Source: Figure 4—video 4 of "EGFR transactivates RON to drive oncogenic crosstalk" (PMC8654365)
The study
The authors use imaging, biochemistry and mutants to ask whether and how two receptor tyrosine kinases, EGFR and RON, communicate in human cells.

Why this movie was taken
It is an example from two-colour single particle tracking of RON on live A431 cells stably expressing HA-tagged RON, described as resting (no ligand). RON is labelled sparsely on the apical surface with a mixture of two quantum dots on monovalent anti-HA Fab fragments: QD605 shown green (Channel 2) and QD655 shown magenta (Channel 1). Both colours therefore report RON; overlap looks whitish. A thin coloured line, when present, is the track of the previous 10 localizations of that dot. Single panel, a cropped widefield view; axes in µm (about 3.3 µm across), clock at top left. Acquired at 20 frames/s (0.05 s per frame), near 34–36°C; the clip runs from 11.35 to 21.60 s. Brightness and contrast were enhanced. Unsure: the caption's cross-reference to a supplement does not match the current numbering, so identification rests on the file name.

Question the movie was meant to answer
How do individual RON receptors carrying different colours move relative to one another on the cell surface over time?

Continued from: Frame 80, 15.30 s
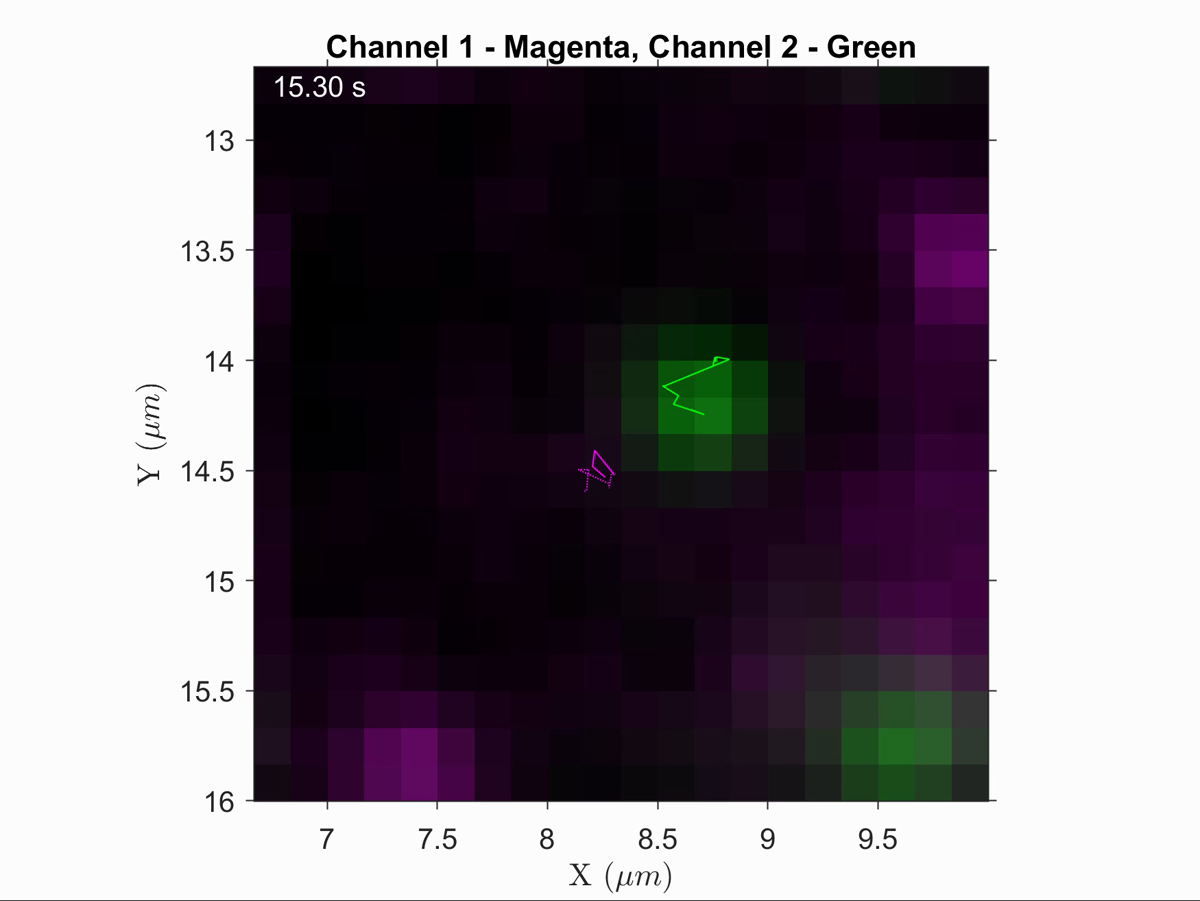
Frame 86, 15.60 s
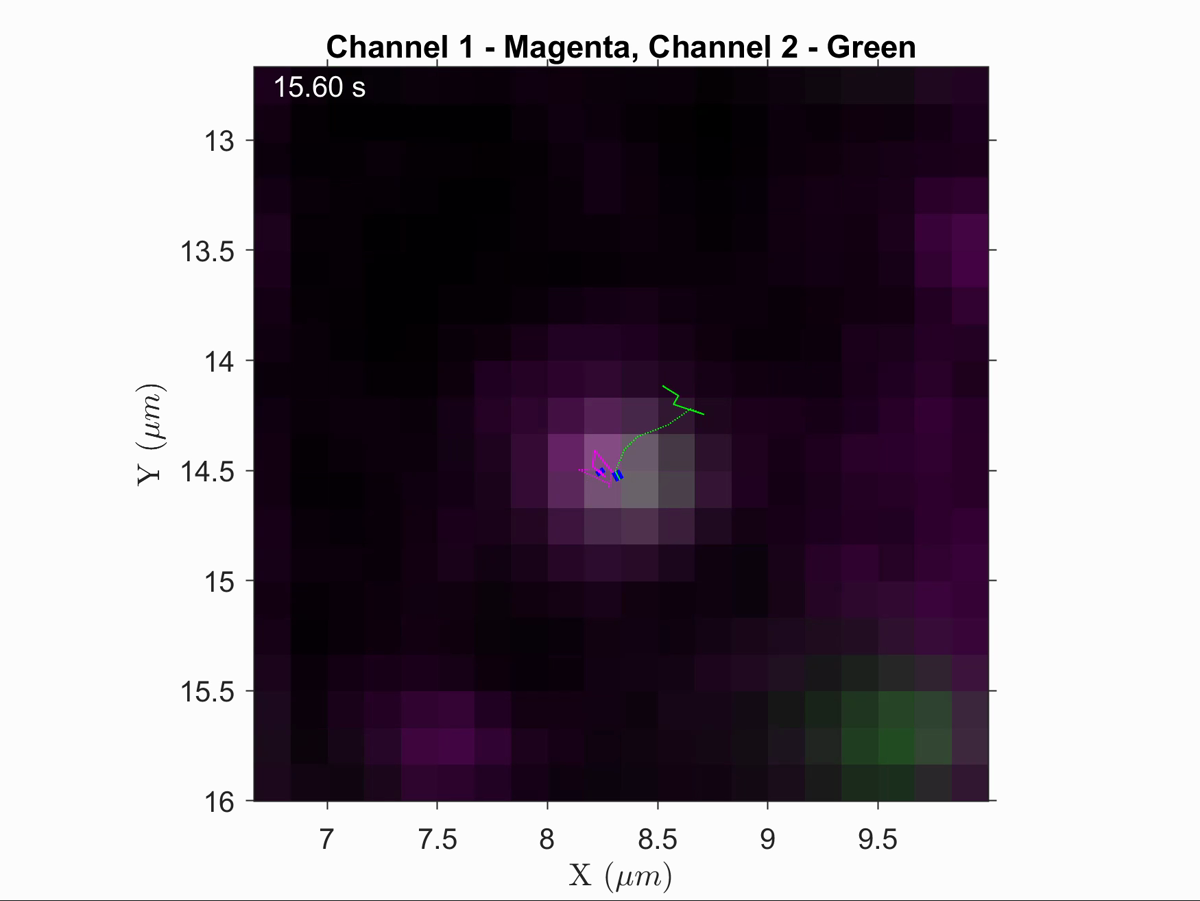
The QD605-RON now diffuses right up to the spot where the QD655-RON was last held, giving the closest approach so far. It covers about 0.45 µm in a fairly steady run from 15.30 to 15.60 s, while its partner is mostly dark. The QD655 signal returns at 15.50 s almost where it vanished, so blinking is again likelier than departure, and its receptor probably stayed nearly in place. Bleed-through is unlikely, because the QD605 dot was just as bright at 15.45 s without any QD655 signal.

By 15.60 s the track ends lie roughly 0.1 µm apart, and new marks on both are probably the analysis flagging a candidate interaction. This is the first approach close enough for ligand-independent pairing to be plausible, though a shared actin or membrane corral, or a chance encounter, fits equally well. The test is whether they now stay together and move in step. The edge QD605-RON shows little net movement.

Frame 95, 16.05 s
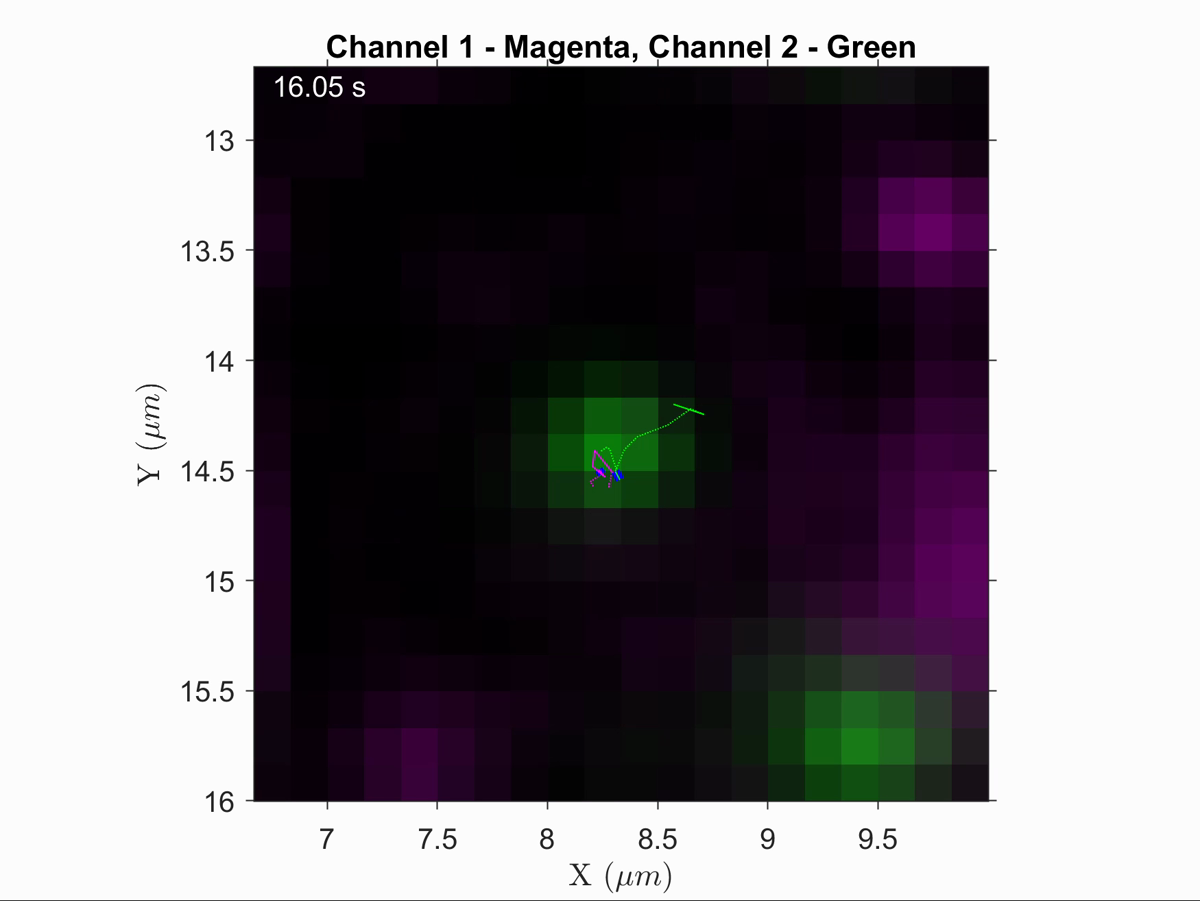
The QD605-RON stops travelling once it reaches the QD655-RON's site. After its 0.45 µm run it stays within about 0.1-0.15 µm from 15.60 to 16.05 s, and its bright dot makes the pause easy to follow. Arrest at a partner's position is what binding would produce, but a shared actin or membrane corral, or a chance pause like its earlier ones, would look the same.

The decisive test is interrupted: the QD655 signal overlaps strongly until 15.70 s, fades by 15.75 s and stays dark from 15.80 s. Blinking remains likeliest, since this dot has repeatedly gone dark and come back nearby, but departure cannot be excluded while it is unseen. Joint motion therefore remains unmeasured.

The edge QD605-RON drifts about 0.2 µm inward. The diffuse QD655 signal along the patch edge brightens at 15.95-16.05 s, but it does not resolve into a single receptor and so gives no test of coupling there. A distinct outlying QD655-RON moves about 0.2 µm inward over the same interval.

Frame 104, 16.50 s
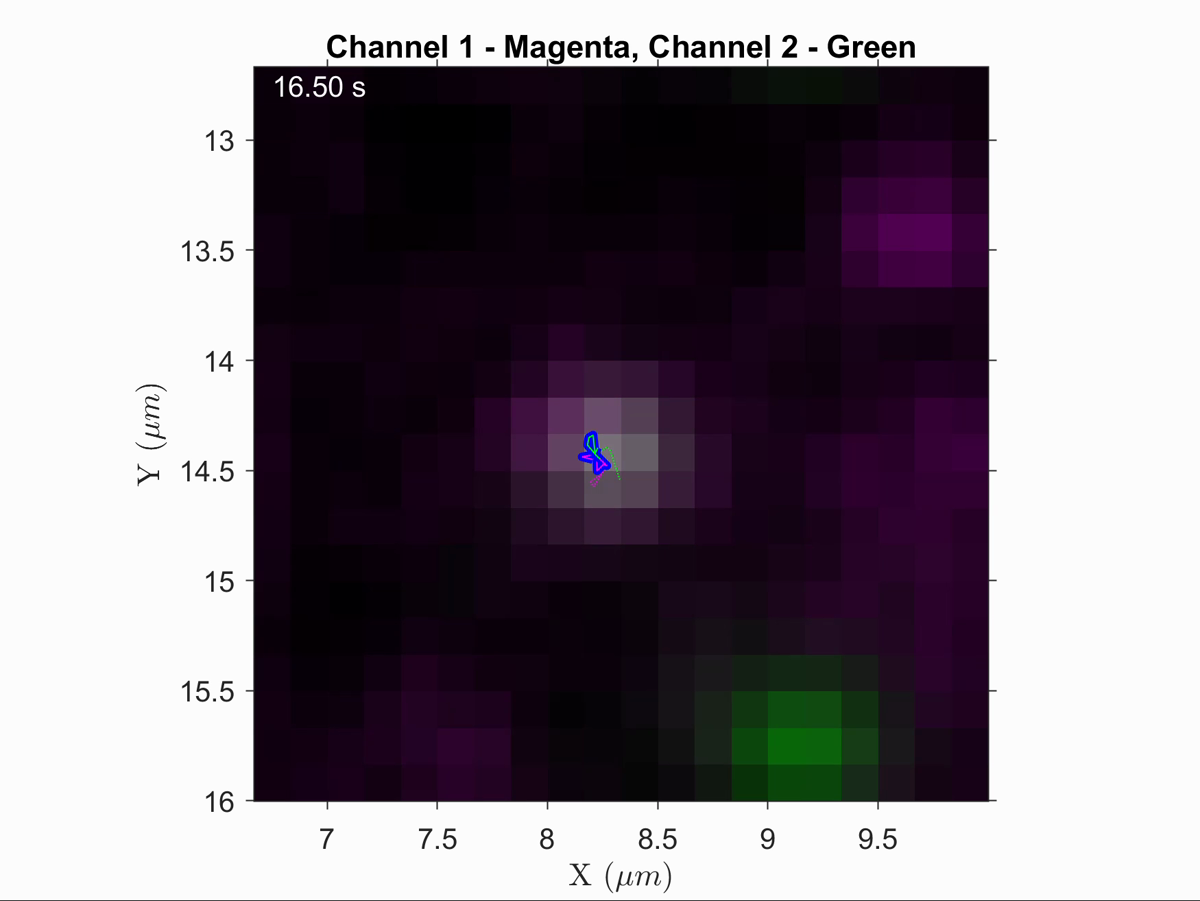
The two central RONs now share one small area of membrane with both dots visible, the strongest sign of pairing so far. The QD655 signal returns by 16.15 s where it was last tracked, so its receptor probably remained there while dark, as suspected. It is not bleed-through, because the QD605 dot was brighter at 16.05 s with little QD655 signal.

From 16.25 s both tracks fold within about 0.2 µm, and the apparent interaction marking extends along them. Transient ligand-independent binding would hold two receptors this way, perhaps with an unlabelled partner, but a common actin or membrane corral would too. At 16.35 s the two signals are visibly offset by roughly 0.1-0.2 µm before overlapping again, so close contact is not shown throughout. Because the pair barely travels, joint motion is still largely untested.

The edge QD605-RON, by contrast, drifts about 0.25 µm inward, mostly after 16.35 s, so the confinement is local.

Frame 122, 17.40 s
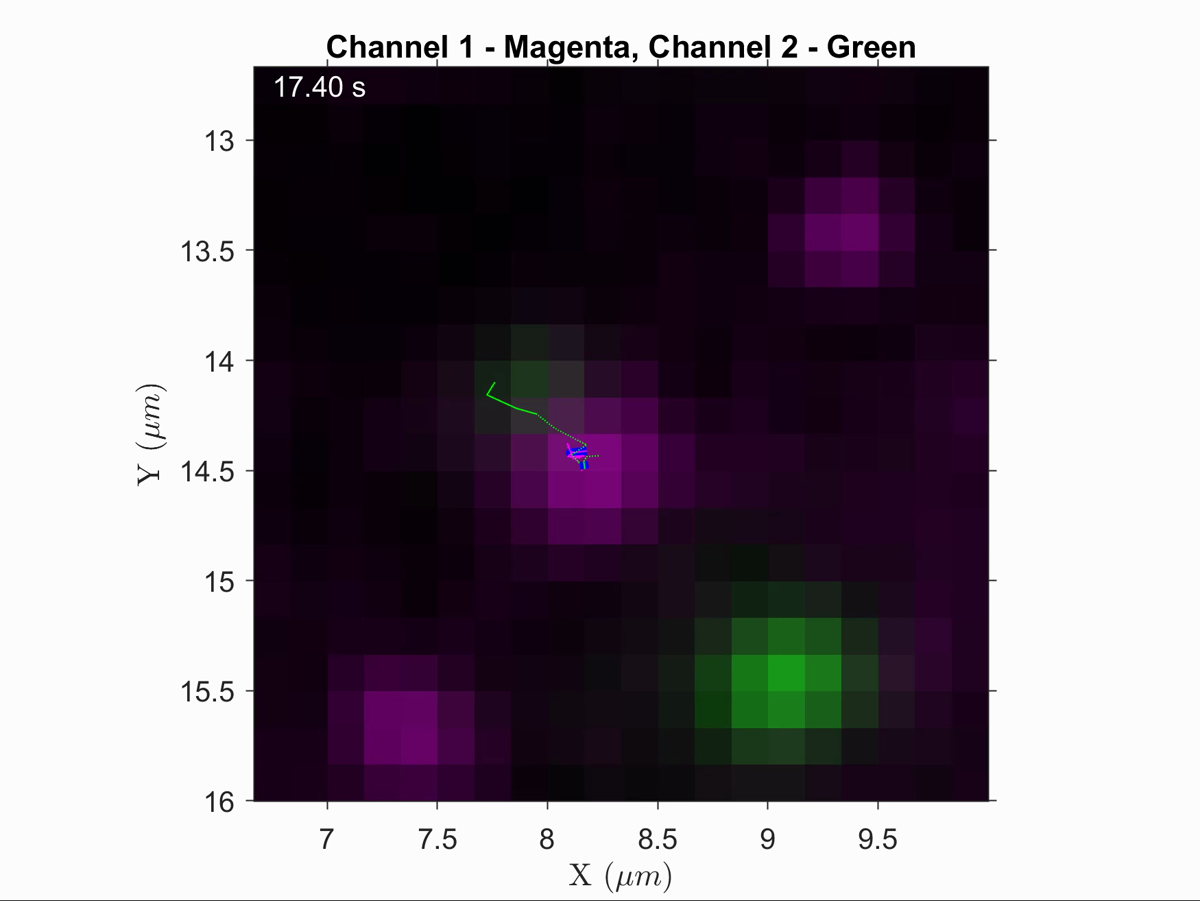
The two central RONs part: the QD605-RON escapes while the QD655-RON stays, ending about 1.4 s of close association. Their centres remain within about 0.1 µm through 17.00 s, barely travelling, and the interaction marking persists. By 17.10 s the QD605-RON is visibly offset, and at 17.20 s it lies about 0.5 µm away. Both dots are bright at that point, so this is real separation, not blinking. The QD605-RON then swings back to about 0.3 µm at 17.30 s without rejoining.

Dissociation of a brief, ligand-independent complex would produce this release, and ligand-driven dimers of the related receptor MET last only about 1 s [PMC12824565], but one receptor escaping a shared actin or membrane corral would look the same. The QD655-RON's track remains within about 0.1 µm after its neighbour leaves, so that neighbour was not what held it. Cortical actin or an unlabelled partner probably contributes. With so little joint travel, binding was never firmly tested, though a long-lived dimer is now unlikely.

At 17.40 s QD605 is dim, probably blinking, with its faint signal still about 0.4 µm away. Two other QD655-RONs each drift about 0.2-0.3 µm in the meantime, so the central QD655-RON's arrest is local.

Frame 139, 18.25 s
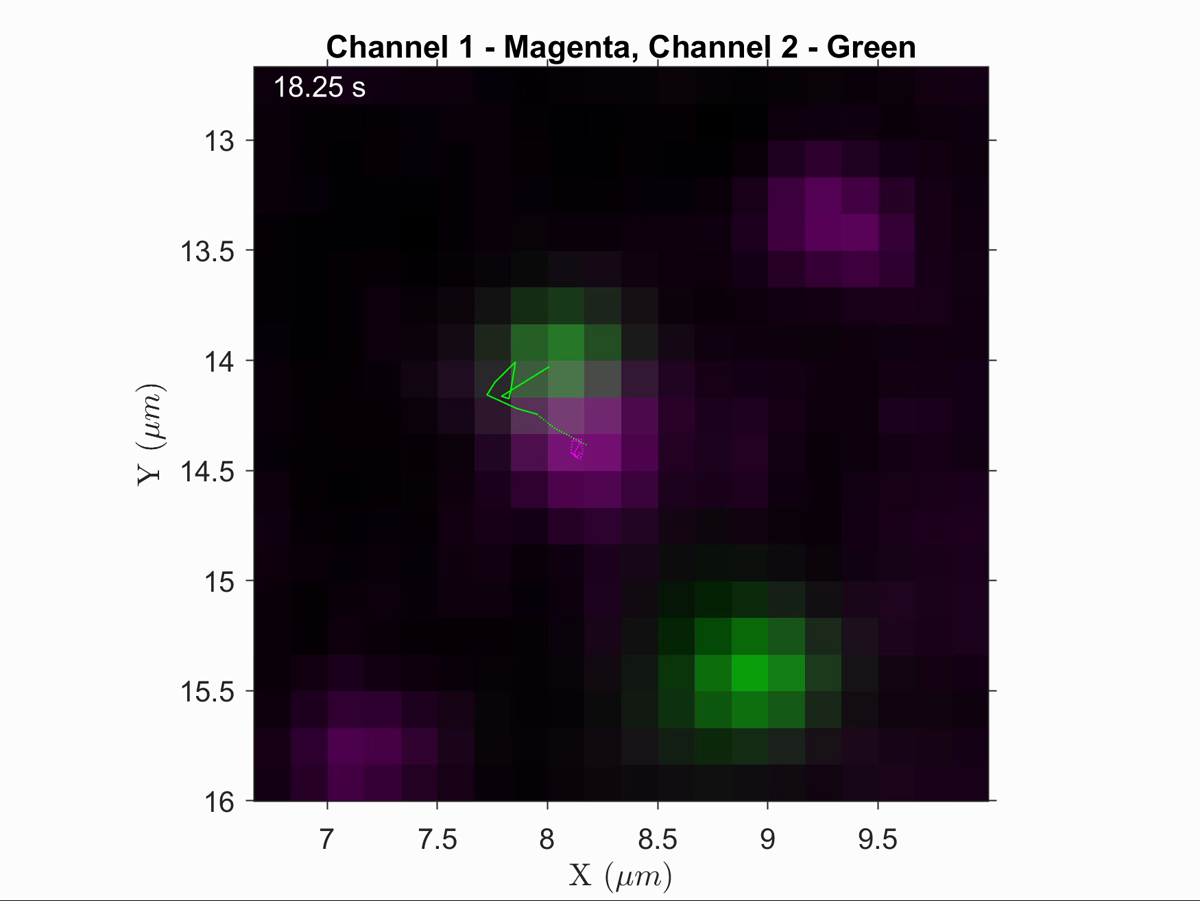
The two central RONs stay neighbours without re-pairing: the QD605-RON wanders over about 0.3 µm, remaining roughly 0.3-0.5 µm away, while the QD655-RON stays confined within about 0.15 µm. The interaction marking drops out as older track points expire and none replaces it. The overlap at 18.25 s is only the margins of two spots whose centres are about 0.35 µm apart, still too far for contact.

The QD605-RON left the site but went little further. A hop into an adjoining actin or membrane compartment would explain this, and could favour repeated encounters, though slow diffusion would look similar. Its widest excursion, about 0.25 µm out and back between 17.55 and 17.75 s, is not followed by the QD655-RON, nor is a shift of about 0.2 µm between 17.95 and 18.10 s. The edge QD605-RON hardly moves during the first of these, so membrane drift cannot explain it. The QD655-RON's continued hold again points to cortical actin or an unlabelled partner.

The edge QD605 signal has roughly doubled since about 17.2 s, while the central QD605 dot has not. A second receptor carrying the same colour could have joined there, a pairing that two-colour tracking cannot see, but one dot changing brightness is equally possible.

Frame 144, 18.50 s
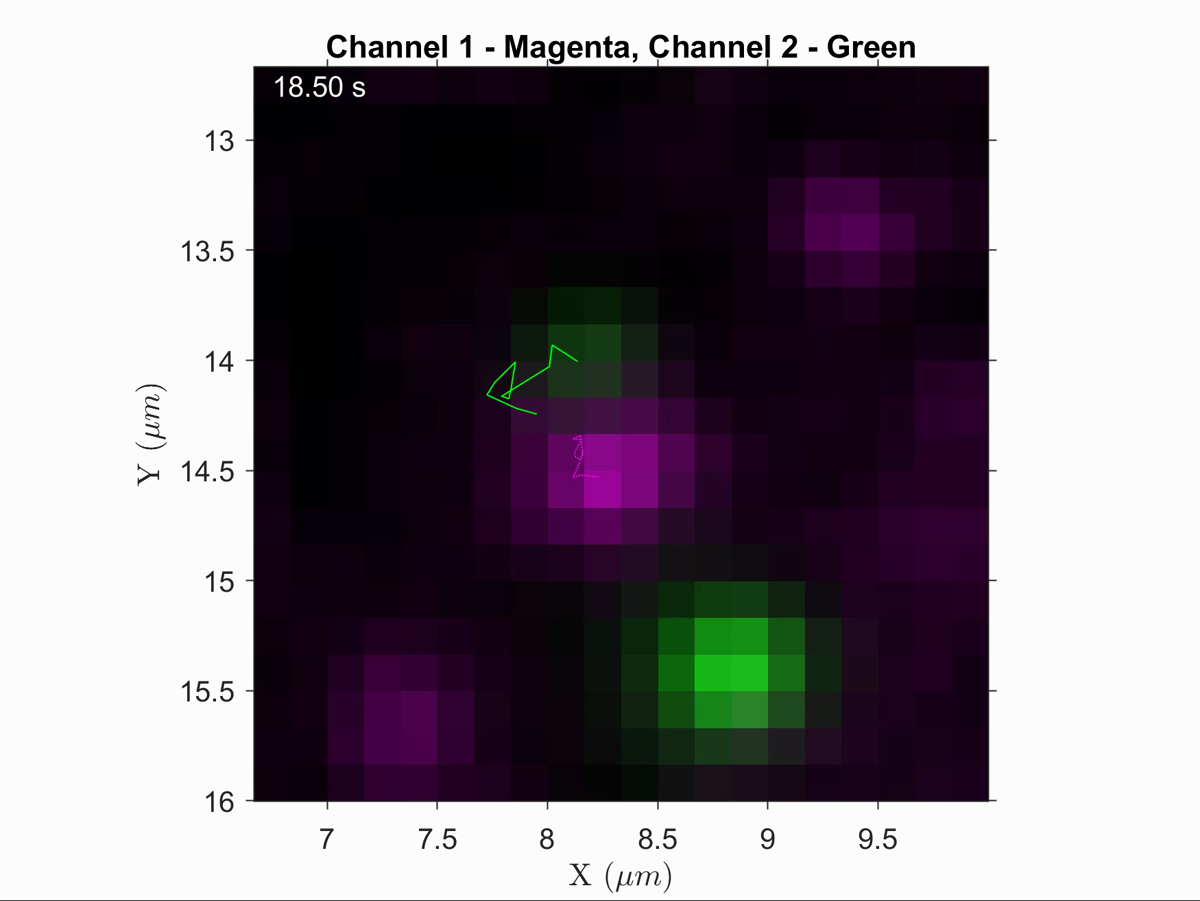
The two central RONs drift slightly further apart as the QD655-RON, until now the more tightly held, loosens its confinement. Its track leaves the roughly 0.1 µm knot, steps about 0.15 µm away from the QD605-RON by 18.40 s, then shifts about 0.1 µm sideways by 18.50 s. The QD655 dot brightens meanwhile, so poor localization is an unlikely cause. A weakening hold by cortical actin or an unlabelled partner would allow this, but so would the receptor shifting within a slightly larger corral.

The QD605-RON moves only about 0.1 µm at a time, and the separation grows from about 0.4 to 0.5-0.6 µm. Both end with a small shift in the same direction, but a single step of this size, at that distance and with QD605 dimming, is not evidence of coupling. An outlying QD655-RON drifts about 0.25 µm inward, while the edge QD605-RON shows only a small net shift, so each receptor still keeps its own pace.

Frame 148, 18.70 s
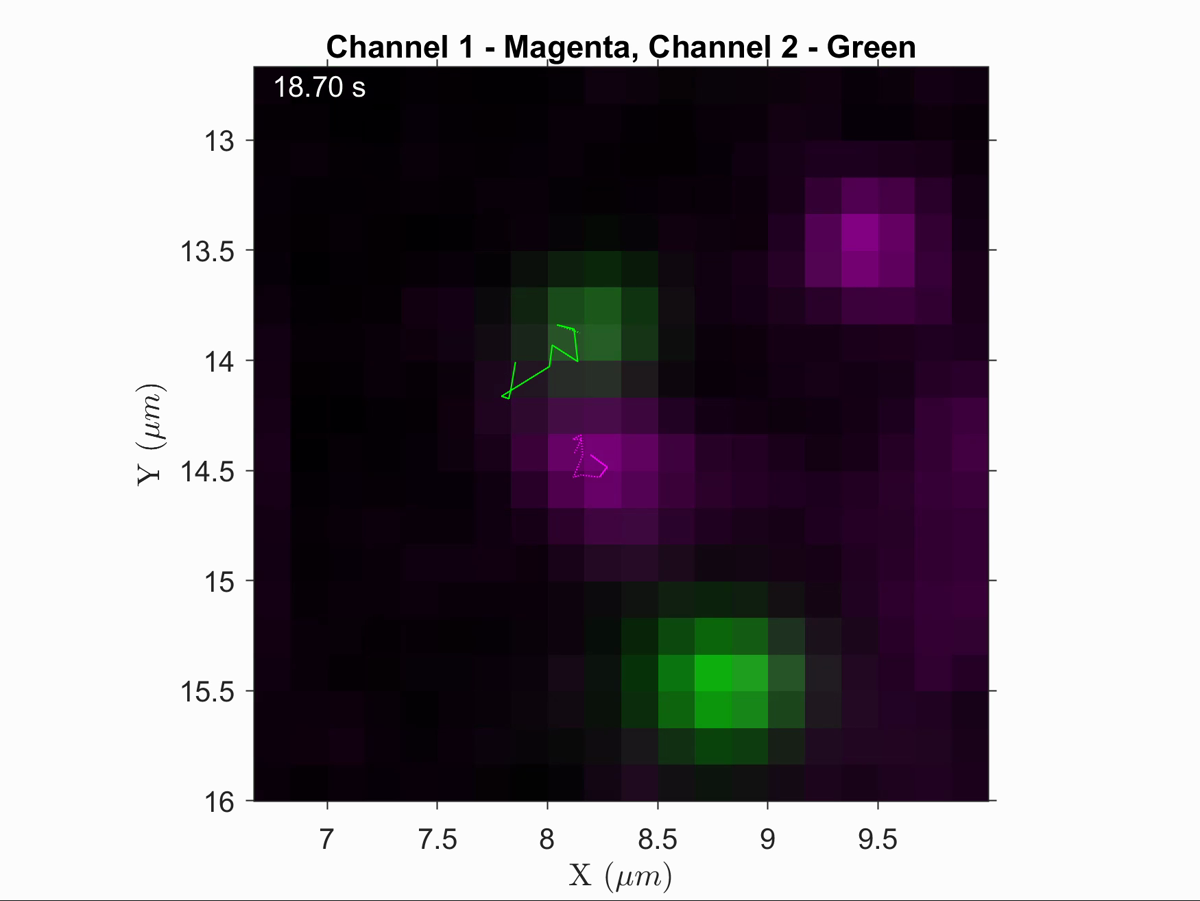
The two central RONs stay apart, each shifting only about 0.1 µm, with no approach or re-pairing. The QD655-RON curls back toward its former knot by 18.65 s, so the loosened confinement described earlier now looks more like a small excursion. A receptor held elastically by cortical actin or an unlabelled partner, or rattling inside a corral slightly wider than the knot, would both return this way.

The QD605-RON takes its main step of about 0.1 µm by 18.55 s, then lingers, keeping the separation near 0.6 µm. Both receptors end displaced in roughly the same direction, but at different moments and by little more than the localization error expected for dim dots, so this does not argue for joint movement.

An outlying QD655-RON shifts about 0.1 µm toward the patch edge by 18.55 s and is gone at 18.60 s. Blinking or departure from the cropped area could explain this. The edge QD605-RON hardly moves.

